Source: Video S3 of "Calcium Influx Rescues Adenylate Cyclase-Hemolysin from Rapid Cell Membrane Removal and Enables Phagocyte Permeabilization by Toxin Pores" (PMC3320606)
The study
The authors add fluorescently labelled, enzymatically inactive forms (toxoids) of the Bordetella adenylate cyclase toxin CyaA to living mouse macrophage-like cells, and study how cells handle the bound toxoid and whether calcium entry into the cells matters for this.

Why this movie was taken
It follows one mutant toxoid, dCyaA-KP (frame label: CyaA-MalE-OVA-E570K+E581P-AC−), which binds the cell-surface receptor CD11b/CD18 but cannot itself conduct calcium into cells. Here 10 µM ionomycin, a calcium ionophore that lets extracellular calcium in, is present. J774A.1 cells in glass-bottom dishes at 37°C received 5 µg/ml toxoid labelled with the far-red dye Dyomics 647, displayed in green; green shows where the labelled toxoid is. There is no other marker. Single panel, live fluorescence imaging, 60× oil objective. The printed clock gives minutes of incubation, from 3.6 to 20.0 min, in 20 frames (roughly 50 s apart if evenly spaced). No scale bar is visible in the frames supplied.

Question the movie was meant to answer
Where on or in the cells is the labelled mutant toxoid over time when ionomycin is present?

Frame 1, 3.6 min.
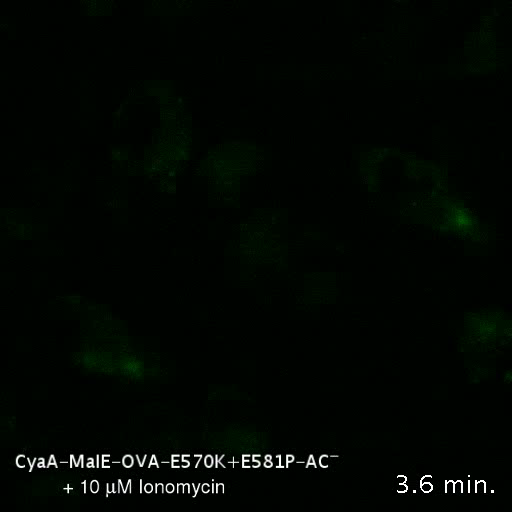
J774A.1 macrophages carry the integrin CD11b/CD18, which normally links adhesion and uptake of complement-coated particles to the actin cytoskeleton, and which Bordetella CyaA uses as its receptor. From other work, the bound toxin inserts into the plasma membrane, lets calcium into the cell and delivers its adenylate cyclase domain to the cytosol, where it floods the cell with cAMP. The toxoid here has no enzymatic activity, so cAMP signalling should not be a factor. In the same cell line, the E570K+E581P mutant binds its receptor almost normally but brings in no calcium and stays diffuse on the surface; ionomycin moves part of it into lipid rafts [PMC2869314]. The experiment therefore asks whether a calcium rise is enough to change where the receptor-bound toxoid goes, for example whether it gathers in the membrane or is endocytosed.

At 3.6 min the macrophages show no sign of surface-bound toxoid. Each gives only a faint haze through its cytoplasm around a dark area, probably the nucleus, with no rim, and the medium is almost black. The haze is stronger in thicker or granular parts, such as the tapered end of one elongated cell. This pattern fits the cells' own fluorescence better than an integrin ligand, and in the companion recordings of this study the cells are already rimmed at this clock time. The toxoid has probably not yet reached these cells, although trace uptake cannot be excluded. Ionomycin's effect on calcium is not measured here.

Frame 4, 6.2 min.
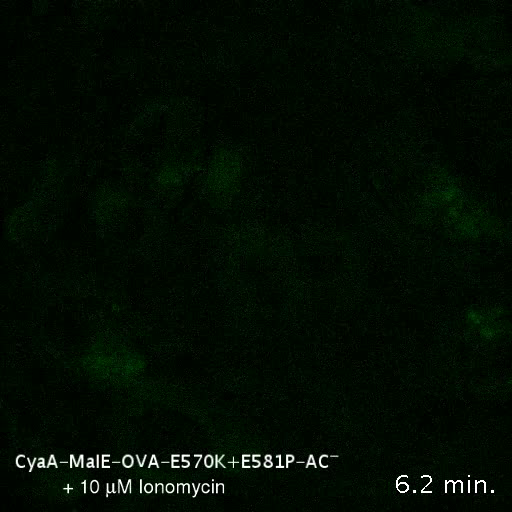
The macrophages probably meet the toxoid only at the end of this interval. From 3.6 to 5.4 min nothing is being bound: the faint cytoplasmic haze keeps its pattern, including the patch in the tapered tip of the elongated cell, and fades slightly, as a cell's own fluorescence would under repeated exposure. A growing ligand signal should do the opposite.

At 6.2 min the cell-free medium jumps almost threefold in one step and evenly across the field, while the cells' excess over that medium hardly changes. A uniform offset of this kind fits labelled toxoid arriving in solution around the cells; a higher detector gain should have brightened the cells in proportion. A small focus or cell-shape change came with it, since the haze becomes more mottled, so the altered pattern is not evidence that toxoid spread or entered the cells. Surface rims are not yet distinct. On this reading, exposure to toxoid starts near 6 min on the clock, and nothing before then can inform on uptake.

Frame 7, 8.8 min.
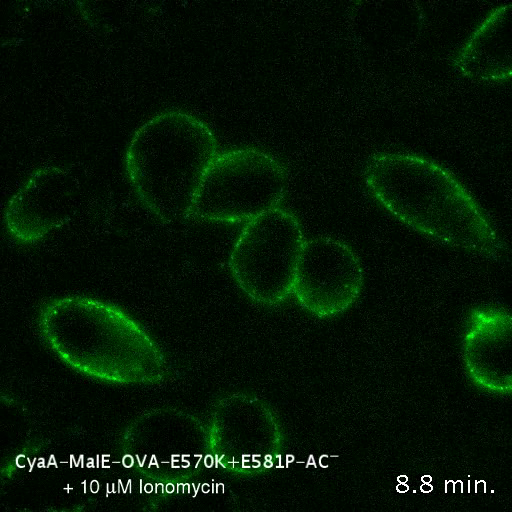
The macrophages are loading toxoid onto their plasma membrane, and nearly all of it is still at the cell edge. A faint outline at 7.1 min becomes a continuous, brighter rim around almost every cell by 8.8 min; the edge signal above the medium rises about fourfold in that time while the medium stays level. Such a rise from almost nothing, soon after the medium brightened, fits the first binding to CD11b/CD18 rather than refocusing on toxoid already there, although some settling of focus may sharpen the outlines.

Small bright spots now stud the rim, most clearly in the elongated cells. They may be clustered receptor, membrane folds or forming endocytic pits. Cells differ in load, perhaps through receptor number, and the cell at the field's edge already has a brighter shoulder. The most heavily loaded elongated cell also shows a haze beside a dark, probably nuclear, region; this could be early uptake, blur from sloping membrane or the cell's own fluorescence. Distinct internal vesicles are not evident, so if ionomycin has raised calcium, bulk internalisation has not followed in these first minutes of binding.

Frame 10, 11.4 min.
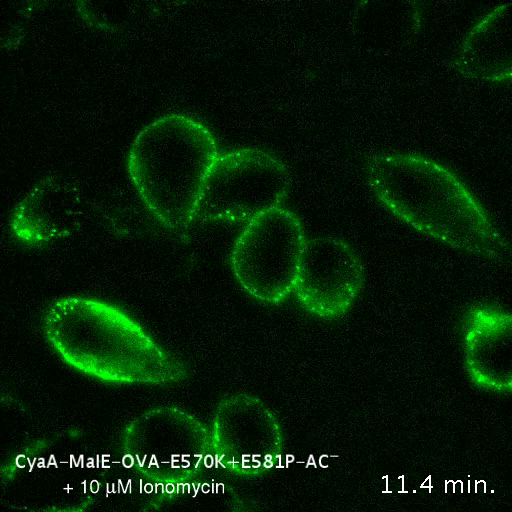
The macrophages go on accumulating toxoid, and some may be moving a fraction of it from the plasma membrane into small compartments just beneath it. In the most heavily loaded elongated cell, discrete spots appear inside the blunt end by 9.7 min and have become a cluster by 11.4 min, while its flanks brighten steadily. The round cell at the end of the central group also becomes more spotted, as does the small cell that lies across a gap from the pear-shaped cell at the group's other end. That small cell is at the same time packing toxoid into a dense patch at its outer tip, the first clear cap here. Early endosomes formed from clustered, toxoid-bound CD11b/CD18 would fit the timing and position of the spots, but spots on sloping or folded membrane could look similar.

Most of the other cells keep a continuous rim, so surface toxoid still dominates and any uptake is partial and uneven. That variation could reflect receptor number, calcium level or the plane sampled. This movie alone cannot show whether ionomycin promotes, slows or leaves unchanged the formation of these spots.

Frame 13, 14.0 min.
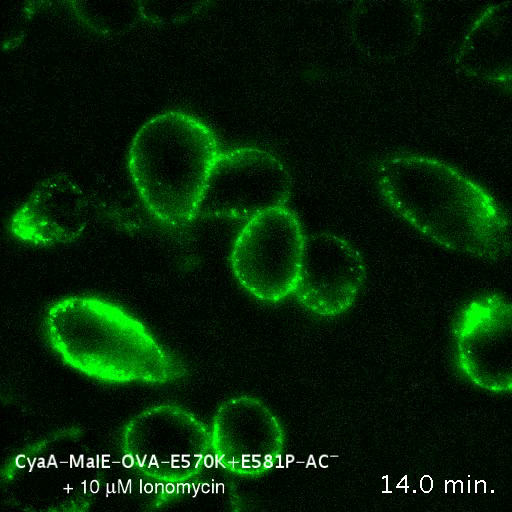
The macrophages are concentrating toxoid in local patches, and several are changing shape. The cell at the field's edge builds a dense patch on one shoulder, mostly after 12.3 min, while bulging outward. The elongated cell above it gathers toxoid along one flank near its tapering end as it broadens and its opposite end draws in. The pear-shaped cell rounds up its point. Calcium-activated actomyosin contraction could produce this rounding and pull receptor-rich membrane into folds, but ordinary macrophage motility or a slight focus change could too.

Uptake is still modest. In the end cell of the central group, haze gives way to discrete spots, some just inside the rim, which fits early endosomes. In the most loaded cell, however, the blunt-end spots now blend into a thickened rim instead of moving inward, which weakens my earlier endosome reading there. Most other cells keep clear interiors and bright rims, so surface toxoid still dominates.

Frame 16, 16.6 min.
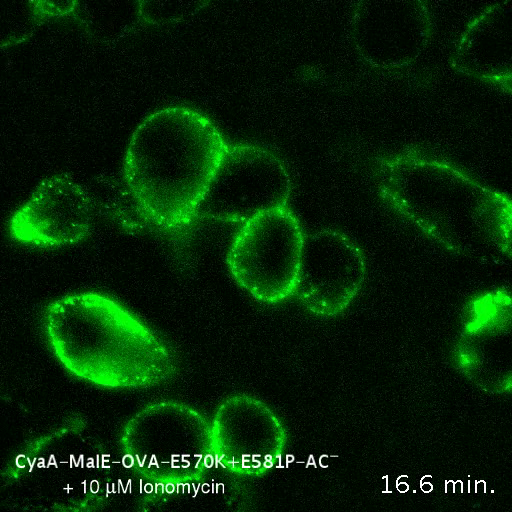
The macrophages are drawing surface toxoid into caps, with a smaller share apparently entering vesicles. In the cell at the field's edge, the shoulder patch grows into a dense, lobed cap. A second focus forms on its flank after 14.8 min while the rim between and beyond them thins, so toxoid may be moving within the membrane as well as still arriving. The small cell facing the central group enlarges its tip patch, and the elongated cell shifts its bright flank toward its tapering end. In this cell line, entry of extracellular calcium activates calpain, which cuts the talin tether of CD11b/CD18 and lets the toxin-integrin complex gather in raft patches [PMC2869314]; ionomycin could allow that here. Cortical actomyosin flow, membrane folding or macropinocytosis could also make such large caps, and nothing in the movie reports which.

The end cell of the central group keeps a few spots just inside its rim in every frame, which strengthens the early-endosome reading there. The most loaded cell hazes inward as its tail shortens, but sloping membrane could explain that. Most other cells remain rim-labelled with dark interiors, so the response stays uneven and bulk uptake is still absent.

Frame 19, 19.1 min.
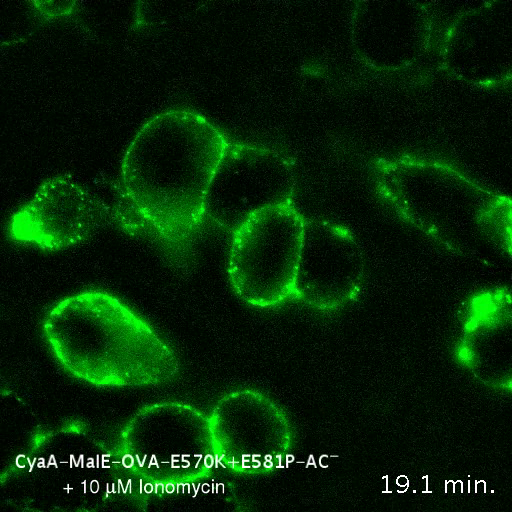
The macrophages keep most of their toxoid at the surface but continue to gather it into fewer, denser patches, with no wave of endocytosis by 19.1 min. In the capped cell at the field's edge, the flank focus brightens and the main cap stays dense. The small cell facing the central group keeps its packed tip. The oval central cell gathers toxoid near its contacts with neighbours, where two adjoining membranes may add signal.

The end cell of the central group loses its inner spots after 18.3 min and shows patches on its rim instead, so I now hold the early-endosome reading there less firmly: vesicles may have left the plane, or the spots were membrane folds. In the most loaded cell, haze now surrounds a sharper dark, probably nuclear, area and fills the tail. Unresolved vesicles could produce this, but the pear-shaped cell's similar haze continues beyond its sharp outline, which favours sloping, out-of-focus membrane there. The lower pair stays rim-labelled.

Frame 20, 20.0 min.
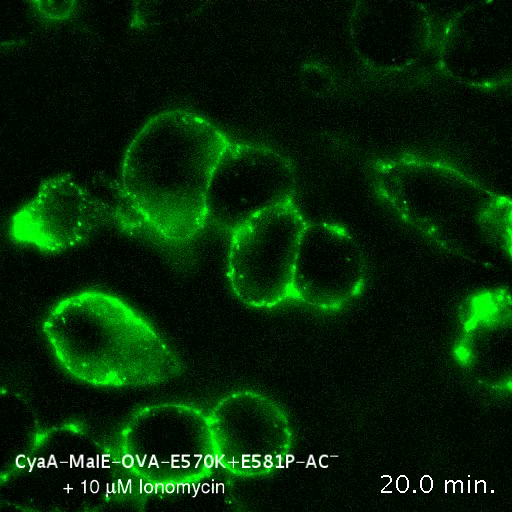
The macrophages still hold most of their toxoid at the plasma membrane at 20.0 min, with only modest rearrangement in this last interval. The oval central cell's rim becomes more broken and beaded, and a bright wedge persists where it meets the end cell. The end cell's lower rim brightens into a patch, consistent with CD11b/CD18 clustering or membrane folding. Isolated spots lie inside both cells and could be early endosomes, but too few for bulk uptake. The dense caps on other cells change little.

The pear-shaped cell now shows a thin rim around its hazy point, with haze extending beyond it, supporting out-of-focus sloping membrane over cytosolic toxoid. A small ring replacing a smudge farther away, toward the upper rim-labelled cells, also suggests a slight focus shift.

If toxoid arrived near 6 min, it has stayed mainly on the surface through about 14 min of exposure. The study's companion recording of the same mutant without ionomycin looks very different at this time, with many bright vesicles through the cells, so the retention here fits calcium slowing uptake. Other work found the opposite relation for the active toxin, whose uptake needed its calcium influx [PMC3044178]. The comparison also differs in dye, cell spreading and focal plane, and lacks a calcium readout.

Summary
J774A.1 macrophages bind the toxoid through CD11b/CD18. This mutant cannot bring in calcium, so ionomycin is meant to supply it. From 3.6 to 5.4 min the cells show only a faint cytoplasmic haze without rims, probably their own fluorescence. At 6.2 min the medium brightens almost threefold in one step, which fits toxoid only then reaching the cells. Rims appear at 7.1 min, and by 8.8 min nearly every cell has a thin, spotted rim around a dark interior, placing most toxoid at the plasma membrane. Most rims brighten by 14.0 min, consistent with continued binding.

Several cells concentrate toxoid into dense patches: the small cell facing the pear-shaped cell at its outer tip, from about 10 min onward; the cell at the field's edge on a shoulder that is bright from the start and densifies after 12.3 min; and the elongated cell toward its tapering end from about 13 min. Calcium-triggered release of the integrin from talin, cortical flow or membrane folding could produce these caps. By 20.0 min the caps persist, and the oval cell and end cell of the central group have beaded, patchy rims. A few spots lie inside cells and may be endosomes, but most interiors remain dark.

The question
With ionomycin present, most labelled toxoid stays at the cell surface through 20.0 min, roughly 14 min after it apparently arrives, first as fairly even rims (8.8 min), then increasingly as patches and caps (14.0, 16.6 and 20.0 min). Inner spots, as in the end cell at 14.0 and 16.6 min, suggest limited uptake at most. The movie answers the location question largely but not completely: rims are clear, whereas haze, caps and near-surface spots could mix folded membrane with vesicles. In the study's companion recordings, the same mutant without ionomycin gathers in many vesicles through the cells by 11 to 20 min, whereas the calcium-conducting toxoid stays mostly on rims, and the mutant does too when mixed with that toxoid. The result therefore fits calcium entry slowing uptake, although other groups report that calcium influx promotes uptake of active toxin [PMC3044178, PMC3772820]. Different dyes, focal planes and exposure times, and the lack of a calcium readout, keep this from being proof.

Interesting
1. Three cells build dense caps while many neighbours keep rims. Caps could be raft-linked receptor clusters, ruffles or packed macropinosomes. In the same cell line, ionomycin drives part of this mutant into lipid rafts, and calpain cutting of talin is needed for toxin patches to form [PMC2869314]. I am confident that toxoid concentrates there, but unsure of the structure. Imaging with an actin reporter, a fluid-phase dextran and a uniform membrane dye, with and without calpain or actomyosin inhibitors, would help separate these.

2. Toxoid load differs greatly between cells in the same dish; the most loaded elongated cell far outshines the upper rim-labelled cells by 14.0 min. Receptor number or activation could explain this, though focal plane contributes. I am fairly sure of the difference. Co-staining CD11b and measuring toxoid per cell in z-stacks would test it.

3. The oval and end cells change from finely spotted rims to coarser patches between 16.6 and 20.0 min, with a bright wedge at their contact. This could mark late receptor clustering or calcium stress; two adjoining membranes may explain the wedge. My confidence is moderate. A membrane dye, calcium reporter and viability dye would test it.

